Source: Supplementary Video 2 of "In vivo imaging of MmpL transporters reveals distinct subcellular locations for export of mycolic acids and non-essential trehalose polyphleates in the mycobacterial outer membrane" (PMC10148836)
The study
The authors use fluorescence microscopy of live Mycobacterium smegmatis, a rod-shaped bacterium, to ask where in the cell two inner-membrane lipid transporters are found. MmpL3 exports mycolic acids (as trehalose monomycolate); MmpL10 exports intermediates of trehalose polyphleates, a non-essential outer-membrane lipid.

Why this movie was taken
It follows MmpL3 in single bacteria over several cell cycles. The strain is wild type carrying plasmid pNL3Wag, which expresses MmpL3 fused to the yellow fluorescent protein mVenus, together with Wag31-mCherry as a cell cycle marker. Native untagged MmpL3 and Wag31 are also present. This file is a single panel showing only the mVenus channel, displayed in yellow: brighter means more MmpL3-mVenus. The Wag31-mCherry channel is in a separate movie. Imaging was widefield with a 100x oil objective; the methods describe bacteria on 1% agarose pads in 7H9 medium. There are 61 frames; the frame interval and scale are not given, and no clock or scale bar is visible.

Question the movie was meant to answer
Where in the cell is MmpL3-mVenus, and does its distribution change as the bacteria grow and divide?

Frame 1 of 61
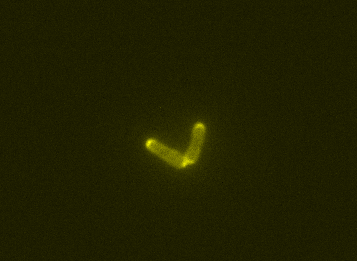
M. smegmatis builds its envelope at its tips: other work shows that it inserts new wall near the poles, organised by Wag31, with the old pole usually growing faster than the pole formed at the last division. That new wall needs mycolic acids, which MmpL3 exports across the inner membrane as trehalose monomycolate to build the outer membrane. The movie asks whether MmpL3 concentrates where envelope is being made, at growing poles and later at the septum, and whether this shifts through the cell cycle. The mVenus reports only the tagged copies, which share the membrane with native MmpL3.

Two rods meet end to end at a sharp angle, so they are probably sisters that have just divided; mycobacterial sisters often snap into this V when the outer wall layer breaks on one side while still hinged on the other. MmpL3-mVenus caps both outer ends, presumably the old poles, more strongly in one sister, and is also concentrated at the junction, where the two new poles abut and their signals cannot be fully separated. A weaker signal runs along both cell bodies, so part of the pool lies outside the poles. Neither cell shows a midcell band, consistent with an early stage before septation.

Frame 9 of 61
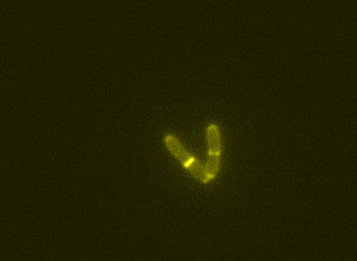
Both sisters have elongated and gone from polar growth to building a septum, and MmpL3 has gathered at the division site. In the longer sister, with no clear band at frame 6, MmpL3-mVenus marks both edges of a midcell band by frame 8, as expected of a ring seen side-on. By frame 9 it is a solid bar, the brightest structure in either cell, probably as the septal membrane closes inward. The other sister shows only the two-edged stage at frame 9, so the sisters are slightly out of step.

A septum stacks two membranes, which alone raises the signal, but the bar far exceeds the sidewall, so MmpL3 is probably enriched there, supplying mycolates for the future poles. The old-pole caps fade meanwhile, suggesting that some MmpL3 moves to midcell. However, the longer sister's cap dims before its band appears, so bleaching or dilution by growth may contribute. The longer sister's septum lies somewhat nearer the junction, consistent with faster old-pole growth.

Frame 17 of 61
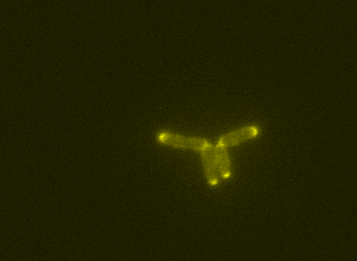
Both sisters complete division, and the four daughters then shift MmpL3 from the septa back to their older poles. The shorter sister's septal bar peaks at frame 12, when the longer sister's is already dimming and that cell has begun to bend. By frame 13 the shorter sister has abruptly bent at its septum too, a second round of the V-snapping inferred at the start, so its daughters have probably separated their walls on one side.

MmpL3-mVenus then fades at the new poles over frames 13 to 17 while it rises at the four opposite ends. These include the two poles that met at the original junction, now resolved side by side. Each daughter therefore favours its older pole, where growth is expected to resume first, probably leaving the newborn pole to mature. The recovery argues against bleaching alone for the earlier cap fading and fits cell-cycle recruitment, though relocated protein cannot be told from newly made copies.

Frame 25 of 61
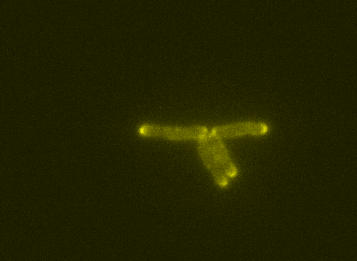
The four daughters are in the elongation phase of their next cycle, and MmpL3 stays concentrated at the older poles while they lengthen. Each cell has gained roughly a third or more of its length, and MmpL3-mVenus still caps all four poles facing away from the junction, where envelope extension and demand for mycolates are probably greatest. With no fixed marks on the wall, though, this channel cannot show how much each pole contributes.

The newborn poles crowded at the centre keep weaker foci, so MmpL3 is biased toward the older pole but not excluded from the new one. The diffuse sidewall pool persists, and no cell has a convincing midcell band, which fits recruitment to midcell being tied to septation.

The inner daughters' caps are unequal for much of the interval but nearly matched by frame 25; one dimmer frame is too little to call departure. The outer daughters swing almost into line, probably pushed by growth of neighbours still held together at their new poles.

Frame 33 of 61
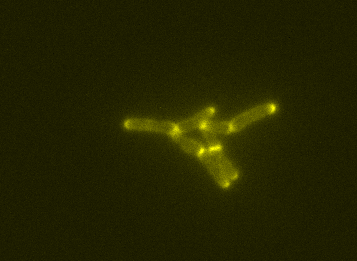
All four cells now enter septation in turn, and MmpL3 follows each one's own cycle. MmpL3-mVenus appears at midcell first in the outer daughter that shows two band edges at frame 26, then in the other outer daughter by frame 28. One inner daughter follows over frames 28 to 32, and the last has a solid bar by frame 33. The outer daughters inherited the oldest poles, so this order fits other work in which such cells often elongate faster (PMC5871693), though four cells cannot establish a rule.

Division proceeds as before: three cells bend abruptly at their septa, by frames 30, 31 and 33, leaving one still septating. In each, the bar stays near its peak until the bend, then loses roughly 40% of its signal in that same frame. MmpL3 probably leaves as the daughters separate, although tilting the two stacked membranes apart would also dim the bar. The outer cells' old-pole caps, dimmed during septation, brighten again. The last cell's cap, strong at frames 26 to 28, weakens as its septum fills. These staggered reversals within one field argue strongly against bleaching or focus as the main cause, and probably reflect MmpL3 being recruited to wherever envelope is being built.

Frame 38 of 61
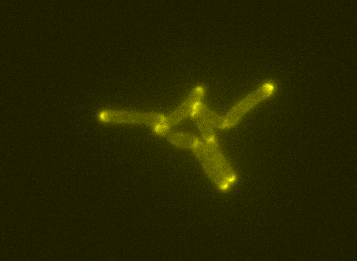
The last inner daughter finishes the septal phase, and its MmpL3 returns to the old pole as in its relatives. Its MmpL3-mVenus bar is strongest at frames 34 to 35, shrinks to a compact spot by frame 37 and is weak by frame 38, while the paired inner old-pole caps, dim at frame 34, become bright. This cell shows little bending and no clear V-snap. In other work M. smegmatis can also separate just as fast while its daughters stay in line, more often when confined (PMC4999543), and this cell lies pressed against its neighbour. MmpL3 may therefore leave either when the septum closes or at a straight separation that this channel cannot show.

The cells that divided earlier already elongate, most clearly the outermost ones, whose old-pole caps stay bright as their newest poles dim. At the colony centre, poles born at the previous division now carry stronger foci. These are the older poles of their present cells, so they have probably matured into MmpL3 sites, though touching poles prevent assigning all the signal.

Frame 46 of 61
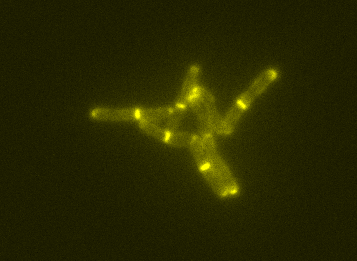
A third round of septation begins, and MmpL3 is recruited to division sites one cell at a time. A cell in the colony centre has a clear MmpL3-mVenus bar by frame 42. The outermost cell on one side shows two band edges at frame 43 and a solid bar by frame 45, when two inner cells also have bands. The opposite outermost cell goes from faint edges to a bar between frames 45 and 46. A central cell leading weakens the earlier suggestion that the oldest-pole cells septate first.

The paired inner cells offer an internal control: the cap of the septating cell dims while its non-septating neighbour's stays brighter. Both outermost caps also fade, so MmpL3 probably shifts toward the septum, although new synthesis could contribute. In the outermost cells the bars lie nearer the younger pole, as expected if the older pole grew more. The first central bar is weakening by frame 46, perhaps as its septum finishes, while the other four remain strong without a clear snap.

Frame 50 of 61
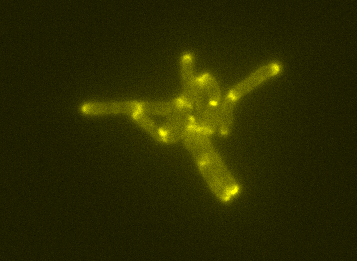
The wave of division now moves through the colony, and MmpL3 leaves finished septa for the older poles while probably starting at another. The first central cell to septate bends at its septum over frames 47 to 48. Two more cells are sharply bent by frame 49: the opposite outermost cell, whose MmpL3-mVenus bar peaks near frame 47 and then weakens, and an inner cell on the other side, whose bend keeps deepening. The first outermost cell loses its compact bar by frame 48, and the septating cell of the inner pair keeps only a faint spot by frame 50. The caps at the outermost and paired poles brighten as these bars fade. The bent outermost cell's inner daughter gains a focus at its own older pole by frame 50, so both sisters appear to follow the same rule.

A bright spot remains where the inner cell bent, but the companion Wag31 recording shows a neighbour's older pole touching there, so the spot is probably mostly that pole rather than a lasting septum. The paired cell again loses septal signal without clear bending, perhaps because its neighbour braces it. Meanwhile a curved central cell shows a faint band at frame 49 that is intense by frame 50, probably a newly recruited septum, though crowding there leaves a touching pole possible.

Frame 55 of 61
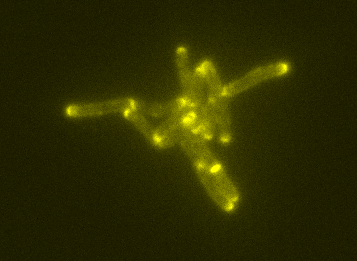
The second cell of the inner pair now septates, repeating what its neighbour did earlier. MmpL3-mVenus is faint at its midcell at frame 52, forms a bar by frame 53 and is intense at frames 54 to 55. Its old-pole cap dims while the neighbour, which has finished its septum, keeps a bright cap. The two cells thus exchange roles side by side, strong evidence that MmpL3 follows each cell's own cycle, though relocation still cannot be separated from new synthesis.

The curved central cell's band peaks at frame 51 and is faint by frame 53; that brief pulse supports the septum reading over a touching pole, and Wag31 builds up at the same place after it in the companion recording. In the cell that snapped, the newborn pole of the outer daughter weakens as its inner sister's older pole strengthens.

A cluster at the colony centre intensifies from frame 52 and looks two-lobed by frame 55. Two separate Wag31 foci already sit at these places before the MmpL3 rises, whereas at septa Wag31 follows MmpL3, so the lobes are probably two abutting poles. They appear to be poles that two sisters formed in the previous round, now the older poles of their present cells and maturing into MmpL3 sites.

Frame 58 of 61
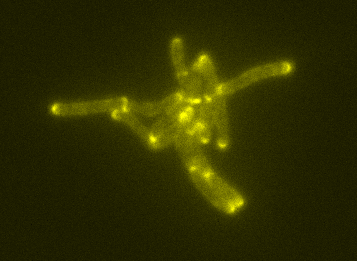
The second paired cell finishes its septum as another cell, probably its sister, begins one near the colony centre. The paired cell's MmpL3-mVenus bar, still strong at frame 56, shrinks to a spot by frame 57, while its old-pole cap recovers until the two paired caps are nearly matched. The pair curves together without a sharp V-snap, so its daughters have either separated in line or not yet separated.

Meanwhile, a thin band spans a crowded central cell at frame 57 and brightens into a short bar by frame 58, consistent with MmpL3 recruitment to a septum. It lies near the middle of the paired cell's sister, so it is probably the last septum of the third round, although overlap leaves some doubt. These sisters' mother was also the last cell of its round, so lateness may be passed down the lineage. The upward-pointing cell's cap dims by frame 57 and a faint band crosses its body at frame 58, perhaps the start of its own septation.

The outermost cells keep elongating with bright old-pole caps. The central two-lobed cluster remains intense, outlasting the curved cell's brief septal pulse, as expected of abutting poles rather than a septum.

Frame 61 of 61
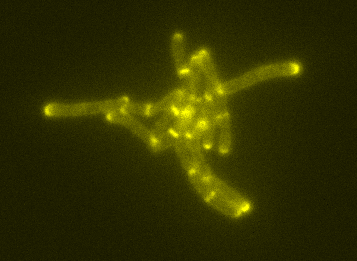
A fourth round of septation now spreads through the colony, recruiting MmpL3 to at least six division sites while the outermost cells are still elongating. The upward-pointing cell confirms its suspected septum: its faint band becomes a bar by frame 59 and is intense at frames 60 to 61 while its cap stays dim. Near the centre, two cells go from paired band edges at frame 60 to solid bars at frame 61. The inner sisters of both outermost cells gain bands too, one faint at frame 60 and two-edged at 61, the other only at frame 61.

One of the paired cells, probably the one that divided first, shows band edges at frame 61 while its cap dims and its neighbour's brightens, reversing their roles again. The short central bar fades by frame 61 as Wag31 builds up at the same place in the companion recording, fitting a finished septum. The outermost cells keep bright caps without bands although their younger-pole sisters already septate, so inheriting the oldest pole does not ensure earlier septation.

Across the movie, MmpL3 alternates between the older pole during elongation and midcell during septation, probably supplying mycolates where envelope is built.

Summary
M. smegmatis alternates between extending its poles and building a septum, and MmpL3 probably concentrates where the cell needs mycolates for new envelope. Two probable sisters began with MmpL3-mVenus at their outer poles and junction (frame 1). Both recruited it to midcell by frame 9, first as two band edges and then as a bar, while their polar caps dimmed. Both bent abruptly at frames 12 to 13, and the signal faded from the newborn poles and returned to each daughter's older pole by frame 17. Four daughters elongated with older-pole caps through frame 25, then septated in turn over frames 26 to 38, three of them bending at frames 30, 31 and 33. A third, staggered round ran from about frame 42 to 61, with three cells bending at frames 47 to 49, and a fourth began at frame 58 before the third had ended. A few cells, notably in the braced inner pair, lost their septal signal with little bending. A weaker signal along the cell body persisted throughout. Because neighbours changed at different times, bleaching or focus cannot be the main cause.

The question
MmpL3-mVenus is enriched at poles and septa, with a weaker pool along the sidewall, and its distribution changes with the cell cycle, as reported before for an MmpL3-GFP fusion in M. smegmatis (PMC4016276). Elongating cells favour the older pole but keep some signal at the new one (frames 17 to 25). Septating cells concentrate it at midcell while their caps dim (frames 8 to 12, 26 to 35, 42 to 48), and the caps recover afterwards. The paired cells, switching at different times (frames 46 to 55), are the best internal control. In the companion Wag31 recording of the same cells, Wag31 reaches the septum one to three frames after MmpL3 and stays at the new poles as MmpL3 leaves. The movie answers both parts clearly for the tagged protein. It only partly shows mechanism: it cannot separate relocation from new synthesis, measure transport or report untagged MmpL3.

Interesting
First, polar caps dim as septal bars brighten, then recover. Poles and septum may compete for a limited MmpL3 pool. The pattern is well supported, the mechanism only moderately. Photoconvert MmpL3 at one pole and track it to the septum, with and without blocking protein synthesis; this approach has shown Wag31 moving from old to new poles (PMC6978421).

Second, newborn poles lose MmpL3 after division, yet poles from the previous division later carry stronger foci (frames 13 to 17, 38, 52 to 55). New poles may have to mature before recruiting MmpL3, which would fit the lag before new poles grow fast and their slow gain of Wag31 (PMC6978421). I am fairly confident of the early loss, less of the maturation because poles touch. Follow isolated cells in microfluidic channels with Wag31 and a pulse-labelled wall to measure each pole's growth.

Third, in six clearly bending cells the septal bar lost about 20 to 45% of its signal in the very frame of the bend (frames 12, 13, 30, 31, 33 and 49), while three unbent cells lost theirs over several frames (frames 35 to 38, 46 to 50, 55 to 57). Separation may release MmpL3, or opening the hinge may simply pull two bright membranes apart. The unbent cells do not rule this out, because confined M. smegmatis can separate in line (PMC4999543). Confidence in the coincidence is good, in its cause low. Image a membrane dye and wall label together at short intervals, and delay separation by depleting the hydrolase RipA, which leaves septate chains (PMC2262848).

